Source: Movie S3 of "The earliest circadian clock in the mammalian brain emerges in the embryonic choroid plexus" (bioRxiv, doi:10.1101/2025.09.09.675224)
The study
The authors culture brain or head slices and isolated tissues from mouse embryos of different ages, record light from circadian clock reporters for days, and ask when and where daily rhythms can be detected. Regions of interest include the fourth ventricle choroid plexus (tissue that makes cerebrospinal fluid) and the hypothalamus, where the suprachiasmatic nucleus forms.

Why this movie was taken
It is the youngest of three slice ages imaged (E15.5, E13.5, E11.5). It shows one sagittal head slice, 300 µm thick, from an E11.5 embryo heterozygous for PER2::LUC, kept at 37 °C in medium with luciferin. Single greyscale panel; brighter means more light from the PER2-luciferase fusion protein, so more PER2. No structure is labelled in the frames. One image per hour (60 min exposure, 4x objective); the printed clock runs from 1 to 250 h in culture. Scale bar 500 µm.

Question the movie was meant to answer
How does the PER2::LUC signal change over time across the slice, and does any region show a daily rhythm?

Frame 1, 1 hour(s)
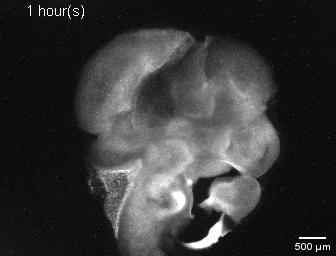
The slice is an E11.5 mouse head whose neural tube has swollen into fluid-filled brain vesicles, still walled largely by dividing progenitors and early neurons. By its outline, the hindbrain probably continues down toward the neck, the midbrain arches over the top and the forebrain lies toward the face. The speckled triangular area behind the hindbrain is probably the fourth ventricle and its thin roof, where the choroid plexus is only beginning to form at this age.

In mature cells, CLOCK and BMAL1 switch on *Per* and *Cry*; PER and CRY proteins accumulate, repress their own genes and are degraded, a loop of about 24 hours. Cells must also stay in phase for a tissue to show a rhythm. The experiment asks whether any embryonic region does this without maternal cues.

PER2 is already being made throughout the head, since nearly all tissue glows. The signal is strongest in a crescent of tissue by the face, in a compact spot beside the hindbrain and along the margin of the presumed fourth ventricle, and low over the cavity between the vesicles. Tissue thickness and luciferin access probably add to these differences. PER2 expression alone does not show a working clock, and one hour cannot reveal a rhythm.

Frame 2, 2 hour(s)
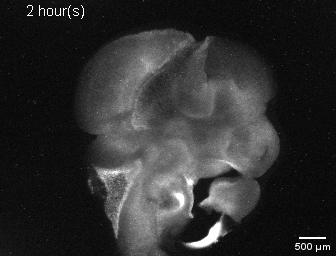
PER2::LUC output falls across most of the head within this first hour. The forebrain, midbrain and tissue in front of the hindbrain all dim together, and the compact bright spot beside the hindbrain shrinks to a thin crescent, probably because its edges have dropped out of display saturation. Because so many unrelated tissues fade at once, a shared cause is more likely than a clock phase in any one region. Luciferase often gives an early burst when luciferin is first added, before settling to a lower level, and slicing and new medium also disturb cells. Real PER2 degradation could contribute, since the protein turns over within hours, but one step cannot separate these.

The presumed fourth ventricle margin and speckled roof hold their signal better than their surroundings, which argues against a purely uniform loss of light, though focus could contribute. The vesicle walls also shift slightly and their edges sharpen, probably as the cut tissue settles onto its support.

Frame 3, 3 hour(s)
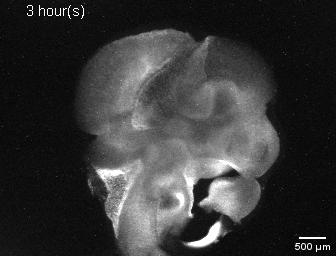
PER2::LUC output recovers across the whole slice, so the dip at 2 hours was brief and shared. The midbrain regains about a quarter of its light, but the block of tissue by the face (probably facial or pharyngeal arch tissue) and the presumed fourth ventricle margin and roof gain about 40%, and the ventral edge of the forebrain and the strip lining the gap beside it also brighten clearly. A shared change in luciferin, oxygen or handling could explain the common part, while the extra gain by the face and ventricle points to tissue differences.

In cultured cells, fresh medium and handling can induce *Per* genes within an hour, with protein following over the next few hours. That probably contributes here, and would be an acute response rather than a circadian phase. Many of the larger gains lie along free or cut edges, so better access to luciferin and oxygen, or tissue settling into focus, could also contribute. This recovery shows that the earlier dimming was not the start of a steady decline, but neither change yet shows a rhythm.

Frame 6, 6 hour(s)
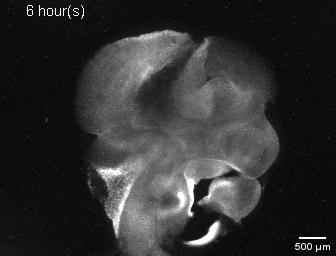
The early rise in PER2::LUC proves transient nearly everywhere. The facial or pharyngeal block, brain walls and presumed fourth ventricle roof all brighten until about 4 hours, then dim through 6 hours. This fits a brief induction of *Per2* by slicing and fresh medium, followed by loss of the short-lived protein, and is not evidence of a daily cycle.

The loss is uneven. The core of the facial block drops by about 40% in two hours while its rim stays brighter, whereas the brain walls and ventricle tissue lose roughly 15%. The strip lining the gap and the compact crescent beside the hindbrain appear to hold, although both sit partly at the display ceiling. Surface layers may make more PER2, or the thick cores may be short of oxygen, which luciferase needs; light alone cannot separate these. Tissue around the cavity between the vesicles also darkens, including the small bright tongue at its lower end.

The hindbrain-side margin of the ventricle stays close to saturation through 6 hours while the roof beside it is already fading. The region as a whole therefore follows the same early peak as the rest of the head.

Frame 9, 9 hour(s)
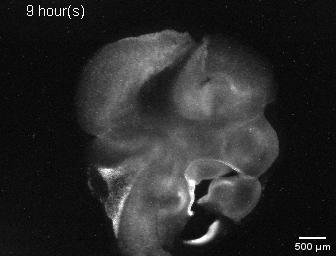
PER2::LUC output now falls in nearly every tissue, including those that had held out. The presumed fourth ventricle margin dims steadily from 6 to 9 hours as it comes off the display ceiling, and its speckled roof darkens, continuing the decline that the roof and most other tissues began after 4 hours. The compact crescent beside the hindbrain loses much of its brightness, the large crescent below the facial block starts to fade, and the facial block's core darkens further inside a fading rim.

The shared early peak followed by decline at different speeds fits decay of *Per2* induced by slicing, with tissues differing in how long they make the protein or how fast they degrade it. It could equally be the falling phase of a first cycle, or luciferin settling; only a later rebound would tell. The strip lining the gap stays bright, though display saturation could hide a decline there.

A small streak in the forebrain wall brightens instead, while the folds around it lose their sharp borders, so tissue flattening probably contributes.

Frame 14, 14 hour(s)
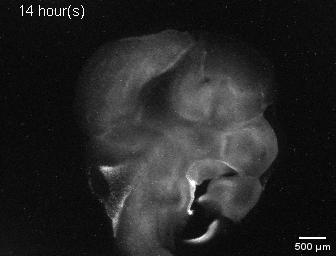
PER2::LUC continues to decline in the brain walls, but no longer across the whole head. The midbrain and forebrain walls dim gradually from hour to hour, the forebrain streak fades, and the compact crescent beside the hindbrain nearly disappears. The presumed fourth ventricle margin and speckled roof also keep falling, though the margin stays brighter than the adjacent hindbrain. With no rebound there, a first circadian trough and simple decay of culture-induced PER2 remain equally possible.

The rounded lobe above the facial block holds its signal or gains slightly, and a narrow band along its inner border brightens steadily. Loss of luciferin or detector sensitivity across the slice therefore cannot explain the whole pattern. A thin bright line also develops along the midbrain's edge facing the cavity, where progenitors probably line the ventricle. These borders may retain more PER2 or get better oxygen, but cut walls curling or flattening would also concentrate their light. Fourteen hours is still too short to show a daily rhythm.

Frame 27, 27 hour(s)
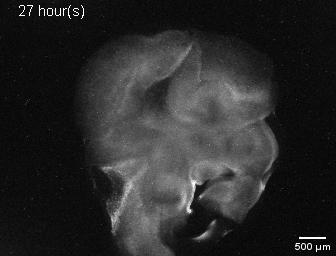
PER2::LUC stops falling and recovers across most of the head. The presumed fourth ventricle margin is lowest at about 16-20 hours, then its hindbrain side brightens by nearly half by 27 hours and extends toward the upper corner. The midbrain and forebrain walls also turn at about 15-16 hours; the midbrain regains roughly a quarter of its light and the dim outer forebrain even more in proportion. Simple decay of culture-induced PER2 therefore cannot be the whole story, but a rebound shared by so many tissues is not evidence for a clock in one place. Slicing could have set many cells to one phase, or the tissue could be recovering from culture stress.

A few tissues do not follow. The facial block has regained some light but levels off from about 20 hours, and the crescent below it, among the brightest tissues at first, keeps fading and thinning, probably because its cells are dying or making less PER2.

The slice also remodels: the cavity between the vesicles narrows, and the lobe above the facial block loses its clear border with neighbouring tissue. The band along that border fades out with it, so geometry probably explains much of its earlier brightening. A forebrain streak and the outer facial edge gain signal too, and tissue bunching could contribute there and at the ventricle margin.

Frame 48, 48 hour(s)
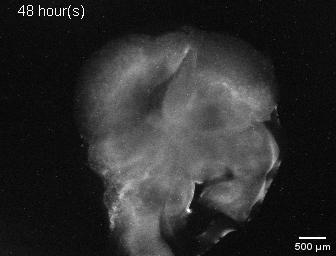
The presumed fourth ventricle margin passes a second PER2::LUC high at about 30-34 hours and dips only slightly by 38-41, less than a tenth along its hindbrain side, before rising again by 48. The brain walls show the same timing: the midbrain and forebrain slow or level off from about 30 to 40 hours and then climb. This wave is therefore largely slice-wide. It is stronger at the ventricle, but one shared wave after slicing does not show a local clock there; a common phase set by culture, or recovery from it, would look alike.

The ventricle region also changes shape: the triangular space closes as the hindbrain tissue and roof crowd together, and the upper margin loses its sharp border. Folding could account for some of the change, including a short bright arc that forms on the hindbrain side by 45-48 hours.

The midbrain and forebrain walls develop broader bright bands, so PER2 is accumulating or tissue is thickening there. Below the face, the large crescent shrinks to faint fragments, the clearest loss of PER2-producing tissue so far.

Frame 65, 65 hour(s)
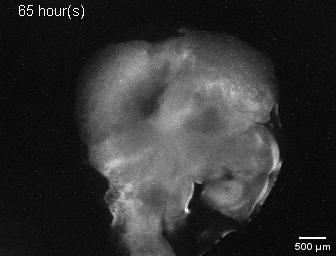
PER2::LUC rises slowly through the brain walls, with the midbrain gaining about a fifth from 48 to 65 hours, while the presumed fourth ventricle tissue stops rising. Its light and its speckles climb until about 54-58 hours and then level off rather than clearly dulling. Against the rising slice this is a shallow third high, only a few percent, about a day after the one near 31 hours. That timing is what a weak local clock would give, but crowding and folding of the tissue could produce a change this small. Partial loss of phase between cells could also flatten it.

Just above the roof, a streak in the hindbrain-side tissue stands out from about 54 hours and is still rising at 65. Either its cells run on a later phase, or it is a fold gathering light; a later fall followed by another rise would favour the clock.

The tissue bordering the cavity and the forebrain band gain signal gradually without a trough, while the upper cleft between vesicles blurs shut. Sustained PER2 production or tissue thickening explains this better than a daily rhythm.

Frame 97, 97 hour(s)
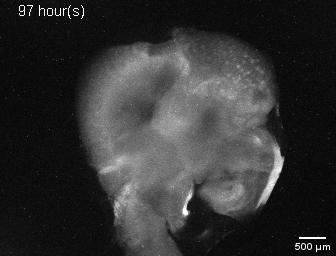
PER2::LUC reaches its broad second maximum in this interval: the midbrain and the slice as a whole are brightest at about 80-85 hours and have begun to dim by 97. A rise over two to three days is too slow for a daily clock and probably reflects more PER2, thicker tissue or recovered health.

The forebrain wall reorganises most. From about 66-70 hours its diffuse band breaks up into separate bright spots, which spread toward the outer surface and persist to 97. Each spans roughly 50 µm, so these are probably cell clusters rather than single cells. Progenitors or neurons may be aggregating as the wall loses its layered order, although local PER2 induction or dying tissue between clusters could contribute. A round dark patch appears among them near the outer wall by about 86-97 hours.

The presumed fourth ventricle roof contracts into a narrower strip. Its light has a small high near 81-82 hours, about a day after the last, but only two or three percent above its trend and while the rest of the slice also peaks. The streak above it narrows into a line reaching the edge and dims by about a tenth after 84 hours, again with the slice.

Along the outer facial edge, separate layers merge into one thick, bright strip, probably surface tissue contracting and stacking. The strip lining the gap shortens and brightens again.

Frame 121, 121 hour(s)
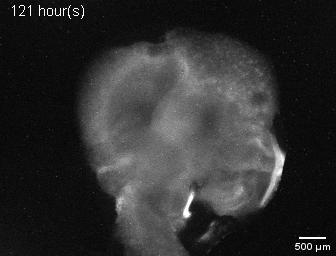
PER2::LUC declines across most of the brain over this day, by about 15% in the midbrain and presumed fourth ventricle tissue and a little more in the forebrain. A shared loss, such as falling luciferin or tissue health, is probably starting.

The ventricle roof shows no convincing high in total light. Extending the earlier spacing puts one near 105-108 hours, but any rise there is about one percent, and its speckled tissue becomes a smaller, duller patch, leaving a compact bright rim at the outer edge by 121. Clock cells may be drifting out of phase or cycling weakly, although contraction could hide a swing. The streak above it keeps dimming with the slice, so a fold remains more likely than a later-phase clock.

The forebrain clusters fade gradually rather than suddenly, and are clearly weaker by 121. The clusters may be dispersing or losing PER2, or shifting in focus.

The strip lining the gap does the opposite: it shortens, thickens and brightens strongly, so luciferin has not run out there. Contraction could concentrate its light, but its cells may also be making more PER2. Elsewhere the notch between forebrain and facial block closes, probably through tissue spreading and adhesion, and a nearby bright spot draws out into a streak toward the facial-edge strip, which thins and curves.

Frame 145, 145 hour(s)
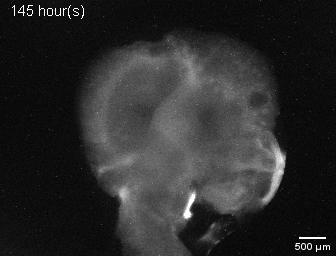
The forebrain wall loses its clustered PER2::LUC pattern over this day. The bright spots fade step by step into a diffuse haze by 145 hours, with no rebound, so the weakening near 121 hours was not a brief focus shift. The clusters may be dispersing, dying or making less PER2, or sinking out of focus. A round dark patch near the outer wall becomes better defined as the surrounding tissue smooths, perhaps a fluid-filled cyst or a pocket of dying cells.

The presumed fourth ventricle roof contracts further: its speckled outer rim shortens from a strip to one compact spot at the notch above the neck. The spot stays bright while the region around it dims, and this shape change prevents a secure call of another clock peak. The streak above it narrows and lengthens, again without a clear daily wave.

The brain walls and the swirl inside the facial block dim gradually, whereas the facial-edge strip holds until about 137 hours before starting to fade, and the strip lining the gap stays at or near the display ceiling. Declining luciferin or tissue health probably contributes in the thick tissue, while the surface strips seem better supplied or make more PER2. Living cells still make PER2 after six days.

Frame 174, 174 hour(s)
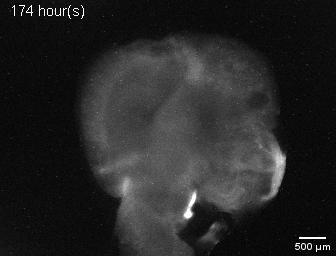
PER2::LUC output declines slowly through most of the slice over this 29-hour span, with no clear trough and rebound. The midbrain and forebrain walls and the facial-edge strip all dim while the slice keeps nearly the same outline. A shared loss, such as falling luciferin, oxygen or cell health, probably contributes, though the strip lining the gap stays bright, perhaps because saturation hides its decline.

The presumed fourth ventricle roof remains a small bright remnant at the notch above the neck, changing from a compact spot into a short streak reaching inward. Its brightness shows no secure daily peak. Any remaining clock cells may be too few, too weak or out of phase, but the shape change could also hide a small swing.

Remodelling is now slow and local. The lower end of the facial strip curls inward, probably as surface tissue contracts. The round forebrain patch persists but loses its sharp border, so whether it is a cyst or dying tissue remains open.

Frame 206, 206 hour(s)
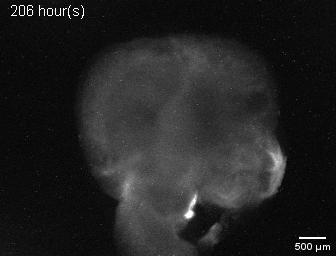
PER2::LUC output keeps sinking over these 32 hours without a trough and rebound in any region, so the slice still shows no daily rhythm. The midbrain and forebrain walls dim gradually, and the band between them at the top fades into haze. The strip lining the gap now narrows and loses brightness too, which supports the idea that saturation had hidden its decline. A shared loss of luciferin or cell health fits best, though the persisting glow means some cells still make PER2 after more than eight days.

The presumed fourth ventricle roof remnant persists as a short, faintly fibrous streak, while the streak above it shrinks toward the outer edge. Neither brightens and dims on a daily schedule.

The facial-edge strip slowly separates: from about 190 hours an inner branch stands out from the outer layer, probably surface tissue folding or pulling apart. The round forebrain patch blurs into its surroundings, as does the dark cleft inside the facial block, so internal boundaries are being lost or are moving out of focus.

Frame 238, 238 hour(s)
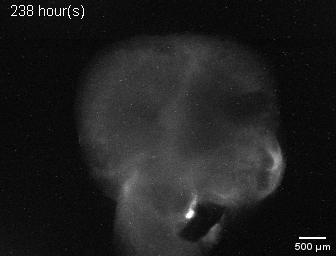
PER2::LUC output continues its slow decline after nearly ten days, and no region shows a daily trough and rebound. The presumed fourth ventricle roof remnant softens from a fibrous streak into a dim band along the notch, and the streak above it fades almost completely. The strip lining the gap loses its upper part, leaving one compact bright spot. Falling luciferin or cell health probably contributes to these gradual losses, and light alone cannot show whether any remaining cells still cycle out of phase.

The forebrain loses signal unevenly: its round dark patch is still recognisable through about 222 hours, then merges into a broader dark zone as neighbouring tissue dims. This fits spreading cell loss or reduced PER2 production better than a stable cyst, although thinning or a focus change is possible.

At the facial edge, the inner branch stays bright while a dark pocket between the strip and the facial block becomes better defined. The surface layer is probably separating, or the cells beneath it are losing PER2.

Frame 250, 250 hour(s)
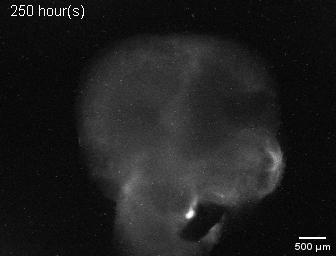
The slice ends its tenth day still losing PER2::LUC slowly, with no local rise that stands out. The midbrain and forebrain walls dim a little further, as do the remnant of the presumed fourth ventricle roof and the facial-edge strip. A shared loss of luciferin or cell health still fits, but twelve hours is only half a cycle, so this stretch alone cannot exclude a rhythm. The compact spot by the gap remains bright, so some cells still make PER2.

At the facial edge, the dark pocket becomes less distinct and the inner branch looks frayed, so the separation I suggested at 238 hours is not clearly progressing; the layers may be shifting or losing signal.

Across the movie, the large changes are slice-wide: an early peak near 4 hours, a low near 15-20, a partial wave near 30, a slow maximum near 83, and then decline. The presumed fourth ventricle tissue adds only a faint ripple of a few percent, with highs near 30, 54 and 82 hours. That spacing hints at a weak or poorly synchronised clock there, but total light gives no robust daily rhythm in any region. Elsewhere, PER2 production without a visible tissue-wide rhythm could reflect absent, weak or unsynchronised clocks.

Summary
In a circadian clock, CLOCK and BMAL1 drive *Per* and *Cry*, whose proteins repress their own genes and are degraded, taking about a day per loop. A tissue looks rhythmic only if its cells cycle in phase. Here PER2 was present throughout the E11.5 head from the first hour. PER2::LUC dipped at 2 h, peaked near 4 h in almost every tissue including the presumed fourth ventricle, and fell to a low at 15-20 h, probably reflecting luciferin addition, slicing and fresh medium. Most of the head then rebounded together to about 30 h, paused until about 40 h, rose slowly to a broad maximum near 83 h and declined to 250 h, probably through falling luciferin or cell health. Meanwhile the bright crescent below the face faded almost away by 48 h, the ventricle space closed, the vesicles rounded together and surface tissue stacked at the facial edge. Forebrain clusters appeared from 66-70 h and faded by 145 h. Some cells still made PER2 at 250 h.

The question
PER2::LUC is widespread, including in the presumed fourth ventricle tissue where choroid plexus forms, but no region shows a robust daily rhythm. The large early swing (high near 4 h, low at 15-20 h, high near 30 h) is shared by midbrain, forebrain and hindbrain, so it fits a response to slicing and culture. After 40 h the ventricle tissue's light varies by only 1-2% (RMS) around its trend, with small highs near 54 and 82 h; the corresponding tissue in the study's E13.5 and E15.5 slices varies by 7-8% with periods near 25 h. In total light this ripple is no more regular than that of several other parts of the slice. One weak hint remains: the contrast of the ventricle's speckles rises and falls about every 25 h (highs near 55, 81 and 105 h, about 2%), more regularly over 60-160 h than elsewhere in the slice. A few weak or poorly synchronised clock cells could cause this, though folding could contribute. The midbrain, forebrain (including any future hypothalamus) and face show no tissue-wide rhythm. In other work, SCN explants cycle from about E15, and preparing the tissue may itself start such rhythms [PMC4249487]. Single-cell clocks out of phase remain possible here.

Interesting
1. Almost every tissue peaked near 4 h, but the facial block lost about 40% of its light in the next two hours while brain walls and ventricle lost about 15%. Tissues may differ in *Per2* induction, PER2 turnover, or luciferin and oxygen supply; luciferase activity itself decays faster at high luciferin [PMC5117186]. The timing is sure, the cause unsure. Test: repeat with a constitutive luciferase, and change medium later to see whether the peak follows handling.

2. Forebrain signal broke into roughly 50 µm clusters, a round dark patch appeared among them by 86-97 h, and the clusters then faded. Progenitors or neurons may aggregate, then disperse or die. The pattern is fairly sure, its meaning unsure. Test: fix at 76, 97 and 145 h and stain for SOX2, TUBB3 and cleaved caspase-3.

3. The strip lining the gap ran against the rest of the slice: it faded by about 40% by 48 h while the brain walls brightened, then shortened and brightened strongly from about 65 to 129 h, mostly while the brain walls declined, and ended as one compact spot. It may be a contracting surface epithelium, better oxygenated tissue, or cells raising PER2. The time course is fairly sure, although saturation clips its early and late highs; its identity is unknown. Test: stain for E-cadherin and PER2, and compare with a constitutive luciferase.

